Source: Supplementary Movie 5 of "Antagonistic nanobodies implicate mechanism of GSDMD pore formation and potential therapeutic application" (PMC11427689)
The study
The authors raised nanobodies (small single-domain antibodies) against human GSDMD and test, in human macrophages with activated inflammasomes, what they do to GSDMD and to the fate of the cell.

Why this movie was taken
It follows single living cells with nanobodies added to the medium. PMA-differentiated human THP-1 cells express C1C-tagBFP, a caspase-1 CARD reporter that is recruited to ASC specks (inflammasomes). They were treated with MxiH, which activates the NLRC4 inflammasome, in the presence of a GSDMD nanobody (VHH GSDMD-1), a low concentration of Alexa Fluor 647-labelled nanobody against ASC, and propidium iodide (PI), a DNA dye that intact cells exclude. Panels are unlabelled; probably, left to right: C1C-tagBFP (green), labelled ASC nanobody (cyan), PI, and brightfield with overlay. Live confocal, selected focal planes from Z stacks; 16 frames. Printed clock 00:30 to 01:29, most likely h:min after treatment. Scale bar 25 µm.

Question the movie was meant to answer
Do the labelled nanobody and PI enter these cells, when and where, and how does this relate in time to changes in the reporter and in cell shape?

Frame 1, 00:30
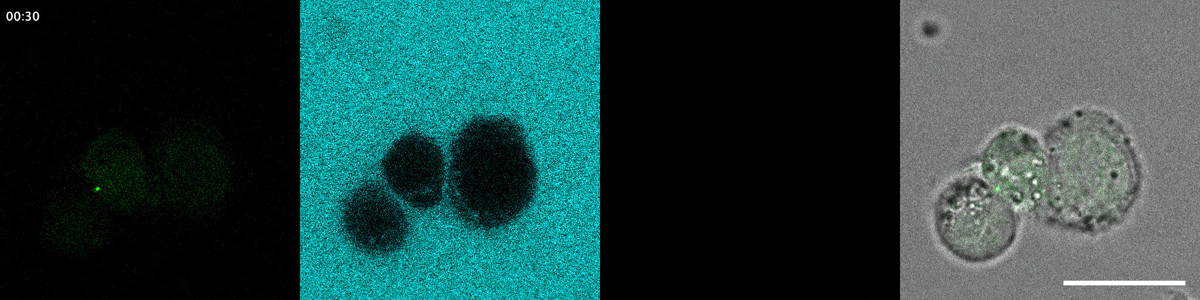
These are human macrophages whose NLRC4 pathway has been triggered. In such cells, NAIP senses needle proteins such as MxiH in the cytosol and activates NLRC4. ASC then polymerises into a single speck that gathers and activates caspase-1, and caspase-1 cuts GSDMD. The freed N-terminal fragments normally assemble into plasma membrane pores, which pass ions and small proteins such as IL-1β and usually lead to swelling and lysis. Here a GSDMD nanobody waits outside. GSDMD is intracellular, so the nanobody must probably enter through the first, transient pores before it can block further assembly (PMC10692205). The labelled ASC nanobody, about 15 kDa, tests for openings that pass a small protein and should bind ASC if it gets in; PI reports entry of a small dye that lights up on nucleic acids.

At 30 min the smallest, middle cell has probably begun to assemble an inflammasome: C1C-tagBFP forms one bright point at its border with the lower neighbour, while much reporter is still diffuse. The large cell looks purely diffuse here, but Movie 4, which shows these same cells in another focal plane, already has a compact speck at its edge beside the middle cell. All three membranes still hold, since the cells exclude the ASC nanobody, PI is absent, and their outlines are rounded without ballooning. Faint nanobody patches near some cell edges are probably medium in folds or endosomes, or out-of-focus light. Speck formation has thus preceded clear permeability.

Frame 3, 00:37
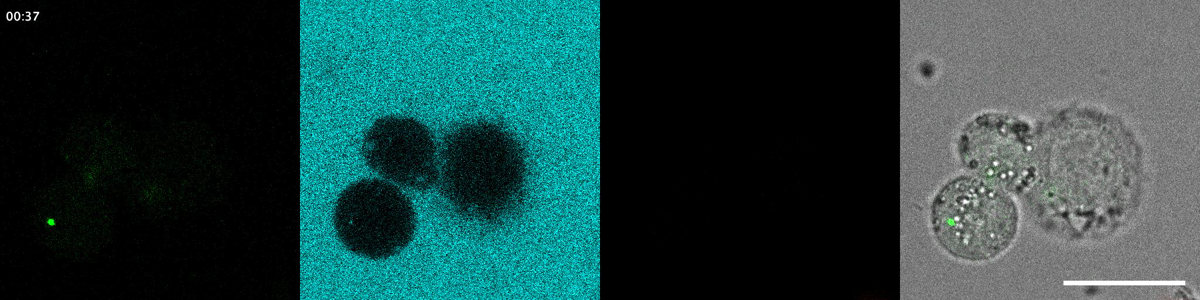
The lower cell now assembles its own inflammasome. C1C-tagBFP first gathers at 00:33 as a small branched cluster, then condenses by 00:37 into one compact point, probably as ASC filaments and their caspase-1 CARD ends pack together, drawing in caspase-1. The middle cell recruits reporter at the same time: its border speck brightens at 00:33, its diffuse signal falls by almost half by 00:37, and in the other focal plane (Movie 4) its reporter packs into a compact speck. The speck's dimming here is therefore a focus effect, and the blurred patch in the large cell is that cell's own speck, sharp in Movie 4.

A faint ASC nanobody point now lies exactly on the lower cell's speck, brighter than almost any other spot in that cell, and absent at 00:33. A trickle of nanobody has probably crossed the membrane and been captured by ASC, as the first small openings would allow, although the cytosol stays dark. Movie 4 shows a similar point on the large cell's speck from 00:33. PI remains undetectable and no cell balloons, so there is no sign of lysis.

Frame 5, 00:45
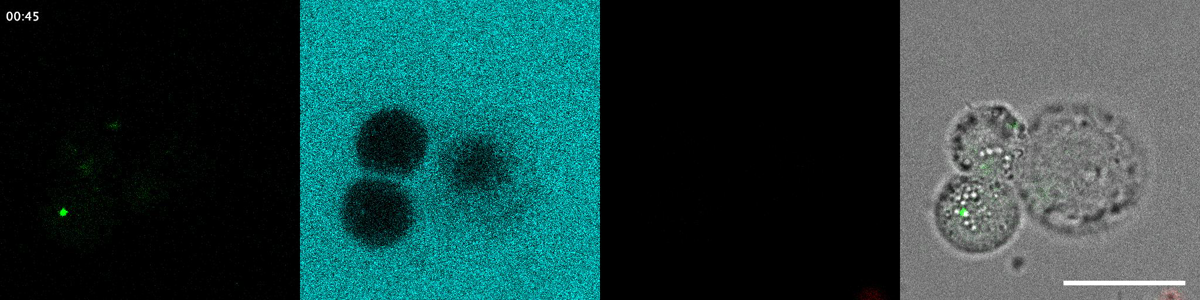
The lower cell keeps a mature inflammasome while its membrane stays closed to bulk protein. The faint ASC nanobody point is clear again at 00:41, is weaker at 00:45, and moves with the C1C-tagBFP speck about 2 µm inward, so it marks ASC. It has not brightened, and the cytosol stays dark. Perhaps a few molecules entered through small or short-lived openings, and the GSDMD nanobody may be limiting further pore assembly, which this movie alone cannot show.

The middle cell has now lost almost all its diffuse reporter, probably because its speck has drawn it in, since the cell still excludes nanobody and so has not simply leaked. The lower cell keeps most of its own. The middle cell's faint reporter point near the large cell is a small second aggregate among its granules, because Movie 4 shows the main speck elsewhere in the same cell at the same time. Its nanobody pocket vanishes, as expected of a fold or vesicle.

The large cell's nanobody-free area shrinks from a blurred rim while its brightfield outline stays wide. It is whole and dark in Movie 4's plane, so this section lies near its edge and the cell is not leaking. The three cells remain PI-negative, although PI stains material at the field edge.

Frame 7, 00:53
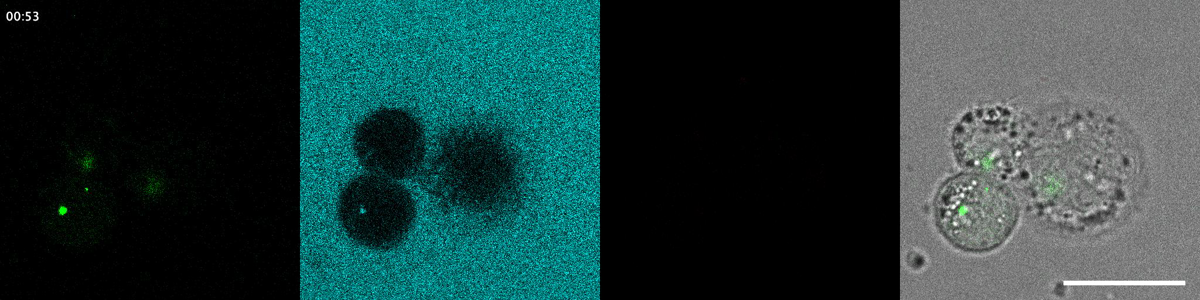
The lower cell is taking in more traces of the ASC nanobody, and its inflammasome is trapping them. The nanobody point brightens by 00:49 and stands out at 00:53, exactly on the C1C-tagBFP speck. Focus may contribute, but bleed-through is unlikely: the reporter was already bright when the nanobody was barely visible, and the middle cell's reporter patch, bright at 00:49, has no matching nanobody point.

The cytosol stays dark, so entry is probably slow, through few or short-lived GSDMD pores, with ASC's many binding sites concentrating what gets in. PI is smaller and should also fit through such pores, so its absence suggests uptake below detection rather than exclusion by size. The cell keeps its rounded shape without ballooning.

The large cell's blurred reporter patch is its speck out of focus. In Movie 4's plane that speck carries a bright nanobody point by 00:49, while the surrounding cytosol stays dark apart from nanobody-filled streaks and patches, probably folds or vesicles. Two whole cells have thus already let nanobody reach ASC. The middle cell's speck, just as bright in that plane, shows no clear label. A tiny second reporter point near the lower cell's upper border could be a small side aggregate or belong to the middle cell.

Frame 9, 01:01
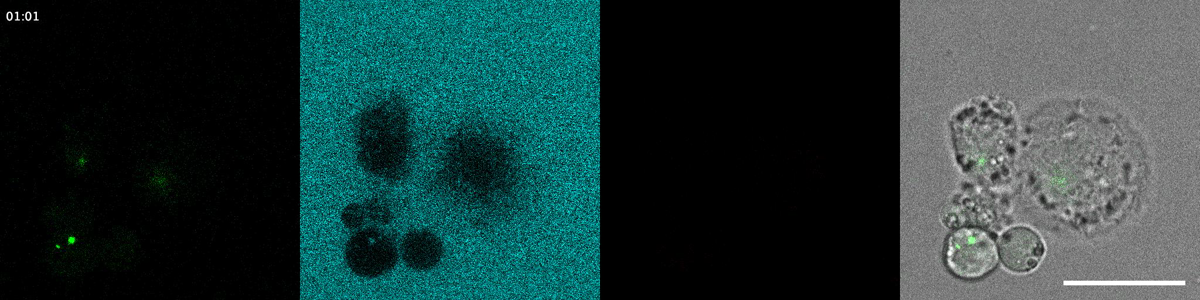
The lower cell is breaking up in a way that looks like apoptosis rather than lytic pyroptosis. At 00:57 it loses its round shape and becomes lobed, and by 01:01 it shows two smooth, rounded bodies and a granular cluster, which may still be joined outside this plane. Such blebbing is usually driven by actomyosin contraction after caspases cut and activate ROCK1 (PMC11139034). In other macrophages lacking GSDMD function, caspase-1 can start apoptosis through Bid and caspase-3 (PMC6505044, PMC7190276), and NLRC4-ASC inflammasomes can activate caspase-8 (PMC5542441). The GSDMD nanobody has perhaps shifted this cell along such a route.

The membrane still holds against bulk protein: both smooth bodies exclude the ASC nanobody, and PI is at most a trace. One body inherits the C1C-tagBFP speck with its nanobody, which is bright at 00:57 and dimmer at 01:01, so focus affects its intensity. A small second reporter point beside it may be a speck fragment.

The neighbours stay whole, though the middle cell turns angular and carries a small bleb by 01:01. Their changing nanobody-free areas reflect focus: Movie 4's plane shows both intact and dark, with the large cell's speck strongly labelled.

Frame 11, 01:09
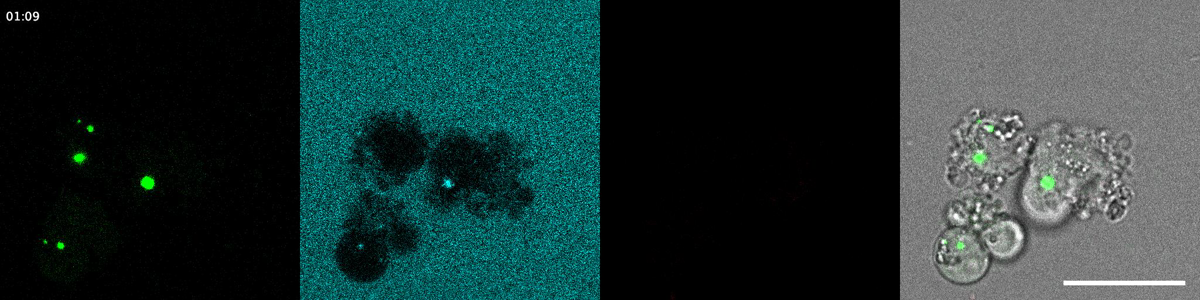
The middle and large cells now follow the lower cell into apoptosis-like break-up, both within about four minutes. At 01:05 both still exclude the ASC nanobody from their bodies, and each has a strong C1C-tagBFP speck, confirming that each owns an inflammasome. By 01:09 both carry grape-like blebs, and the large cell has drawn in from its wide outline to a smooth bulge holding the speck. Such abrupt contraction probably reflects caspase-driven actomyosin activity.

The large cell's ASC nanobody point comes into this plane at 01:09. It looks new, but at 01:05 Movie 4's plane already shows it equally bright on the same speck, so capture preceded break-up here as in the lower cell, and the blebbing brought no sudden inflow. The middle cell's equally obvious speck has no clear nanobody signal, so fragmentation does not require detectable uptake, and bleed-through is again unlikely. Its extra reporter points are side aggregates that were present before it blebbed.

The main cell bodies remain darker than the medium. PI shows only a faint trace away from the specks, roughly a tenth as bright as the nuclei of lysed cells in the control Movie 6, if both are displayed alike, so none has openly lysed.

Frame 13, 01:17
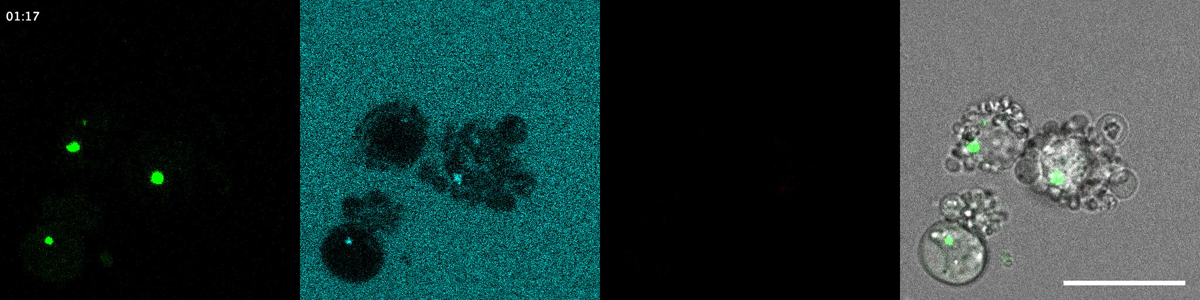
The large cell finishes breaking up, and its membrane may be starting to give way. By 01:13 its smooth bulge has shrunk, and by 01:17 a granular core is ringed by rounded blebs. The nanobody-free area breaks into dark lobes with a greyer centre; either medium fills clefts between them, or the core leaks while the blebs stay sealed. A PI trace beside the core is strongest at 01:17 but still far dimmer than the nuclei of lysed cells in the control Movie 6, so it only weakly favours leakage. The nanobody on its speck does not grow.

The lower cell's two smooth bodies become one larger sphere by 01:13. Its size roughly matches their combined volume, so a connected lobe was probably drawn back as cortical contraction relaxed; the earlier division was apparently incomplete. The sphere still excludes bulk nanobody, yet its speck's nanobody signal rises by about half while the sphere stays equally dark, consistent with continued slow uptake and capture by ASC, though focus may contribute.

The middle cell stays blebbed and dark, and its main speck still lacks nanobody, so fragmentation and permeability remain separable.

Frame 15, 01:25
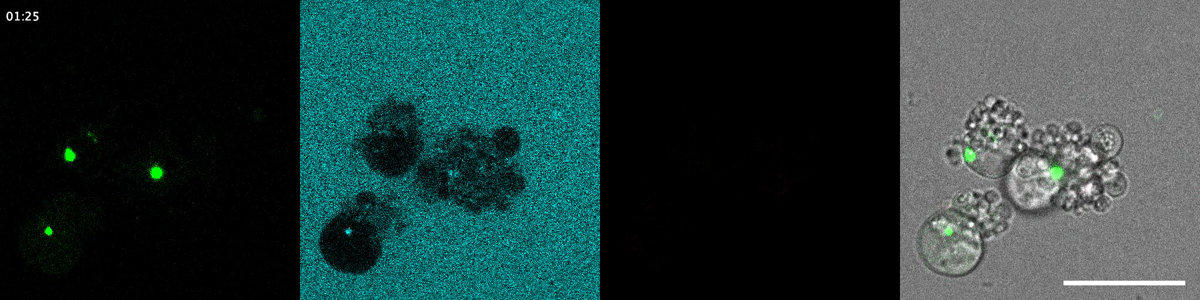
The large and middle cells now take the form the lower cell reached earlier: one smooth, rounded body with blebs gathered to one side. The large cell's granular core gives way by 01:21 to a smooth bulge, with its C1C-tagBFP speck at the border with the blebs, while the middle cell's blebs gather opposite its smooth end. Probably cortical contraction eases locally and cytoplasm flows into the unconstrained region, though focus or rotation may contribute.

The PI trace by the large cell does not grow, which weakens the earlier suggestion of a leaking core. However, its bulge is not clearly nanobody-free; it may lie outside the confocal plane or admit some nanobody. The nanobody point on its speck nearly vanishes at 01:21 and is faint at 01:25 while the reporter stays bright. This is a focus effect, because Movie 4's plane shows the same point bright at both times.

The lower cell's sphere still excludes bulk nanobody, and its speck holds the same nanobody brightness as at 01:17, as if uptake had slowed or its binding sites or the display had saturated. The middle cell's main speck lacks clear label. With PI no more than a trace, break-up has still not become open lysis.

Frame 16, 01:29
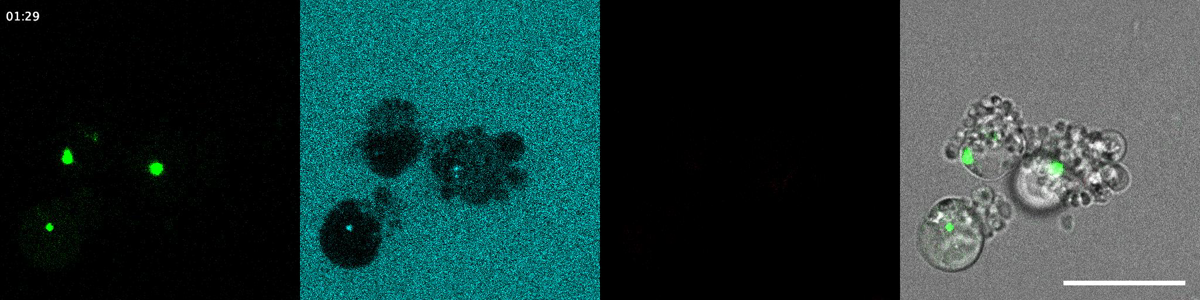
The three cells end the movie in an apoptosis-like, non-lysed state: inflammasomes fully assembled, bodies broken into blebs, and PI still only a trace about half an hour after the first break-up, roughly a tenth as bright as the nuclei of lysed cells in the control Movie 6, if both are displayed alike. The large cell's C1C-tagBFP speck again carries a clear ASC nanobody point, with a fainter one beside it. Its body is greyer than the lower cell's sphere, so partial leakage or out-of-focus medium both remain possible.

The lower cell's sphere still excludes bulk nanobody while its speck stays labelled; its bleb cluster looks smaller, perhaps through retraction or a shift out of plane. The middle cell's main speck still lacks clear label; a weak signal there cannot be told from the nearby medium.

Speck assembly thus came first, trace nanobody entry preceded break-up in the lower cell and, in Movie 4's plane, in the large cell, and lysis did not follow. In Movie 6, with a control nanobody, cells instead flood with ASC nanobody within minutes, gain PI in the nucleus and never bleb this way. The contrast fits GSDMD pores restricted by the nanobody while caspases drive apoptosis.

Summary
MxiH activates NLRC4 in these macrophages; ASC then forms a speck that gathers and activates caspase-1, which cleaves GSDMD into pore-forming fragments. Movie 4 shows the same cells in another focal plane and settles what focus hides here. The large cell had a speck by 00:30, the middle cell assembled one between 00:30 and 00:37, and the lower cell gathered C1C-tagBFP at 00:33 and condensed it by 00:37. ASC nanobody lay faintly on the lower cell's speck from 00:37 and brightly by 00:53, and on the large cell's speck from 00:33 and brightly by 00:49 (Movie 4), while both cells excluded bulk nanobody. Capture by ASC probably revealed slow entry through few or short-lived openings. The lower cell became lobed at 00:57 and appeared divided at 01:01, but its smooth bodies formed one sphere by 01:13. The middle and large cells blebbed between 01:05 and 01:09. All three ended blebbed with no more than a PI trace. This resembles apoptosis more than lytic pyroptosis, probably because the GSDMD nanobody limits pores while caspases stay active.

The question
ASC nanobody enters the lower and large cells in small amounts, seen mainly where ASC specks capture it. In both, capture follows speck assembly and precedes break-up: by about 20 minutes in the lower cell (00:37, then 00:57) and about 35 in the large cell (00:33, then 01:05–01:09). The large cell's point seems to appear at 01:09 here only because the plane changes. The middle cell breaks up without clear capture through 01:29. PI rises to a trace after break-up, roughly a tenth as bright as lysed nuclei in Movie 6 if both are displayed alike, and could partly be autofluorescence. In Movie 6, with a control nanobody, cells flood with ASC nanobody and gain nuclear PI within about 10 minutes of a visible speck in the clearest cell, without such blebbing. That supports an effect of the GSDMD nanobody, although these are only a few cells. Entry sites are unseen.

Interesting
1. The middle cell's bright speck stays without clear nanobody while its neighbours' specks are labelled. Its membrane may have fewer or better-repaired pores, or its ASC may be less accessible: the published ASC nanobody binds ASC's CARD (PMC9174887), which a dense speck might hide, though the large cell's speck is equally bright and labelled. The difference is fairly certain, its cause is not. Permeabilising the cells at the end would test ASC accessibility; blocking ESCRT-III would test repair.

2. Neither speck order nor reporter recruitment predicts break-up order. The lower cell breaks up about 24 minutes after its reporter gathers, with the smallest speck and most of its reporter still diffuse. The large cell takes at least 35, and the middle cell, whose free reporter is nearly gone by 00:45, blebs in the same interval as the large cell. Caspase thresholds may vary, or neighbours may influence each other; synchrony in one pair could be chance. Caspase-1 and caspase-3/7 reporters in isolated and touching cells would help.

3. The lower cell's bodies apparently recombine into a sphere, suggesting connected lobes and relaxing cortical contraction. I am moderately confident, as focus changes. Full Z-stacks with membrane and myosin markers, plus ROCK and caspase inhibitors, would test this.

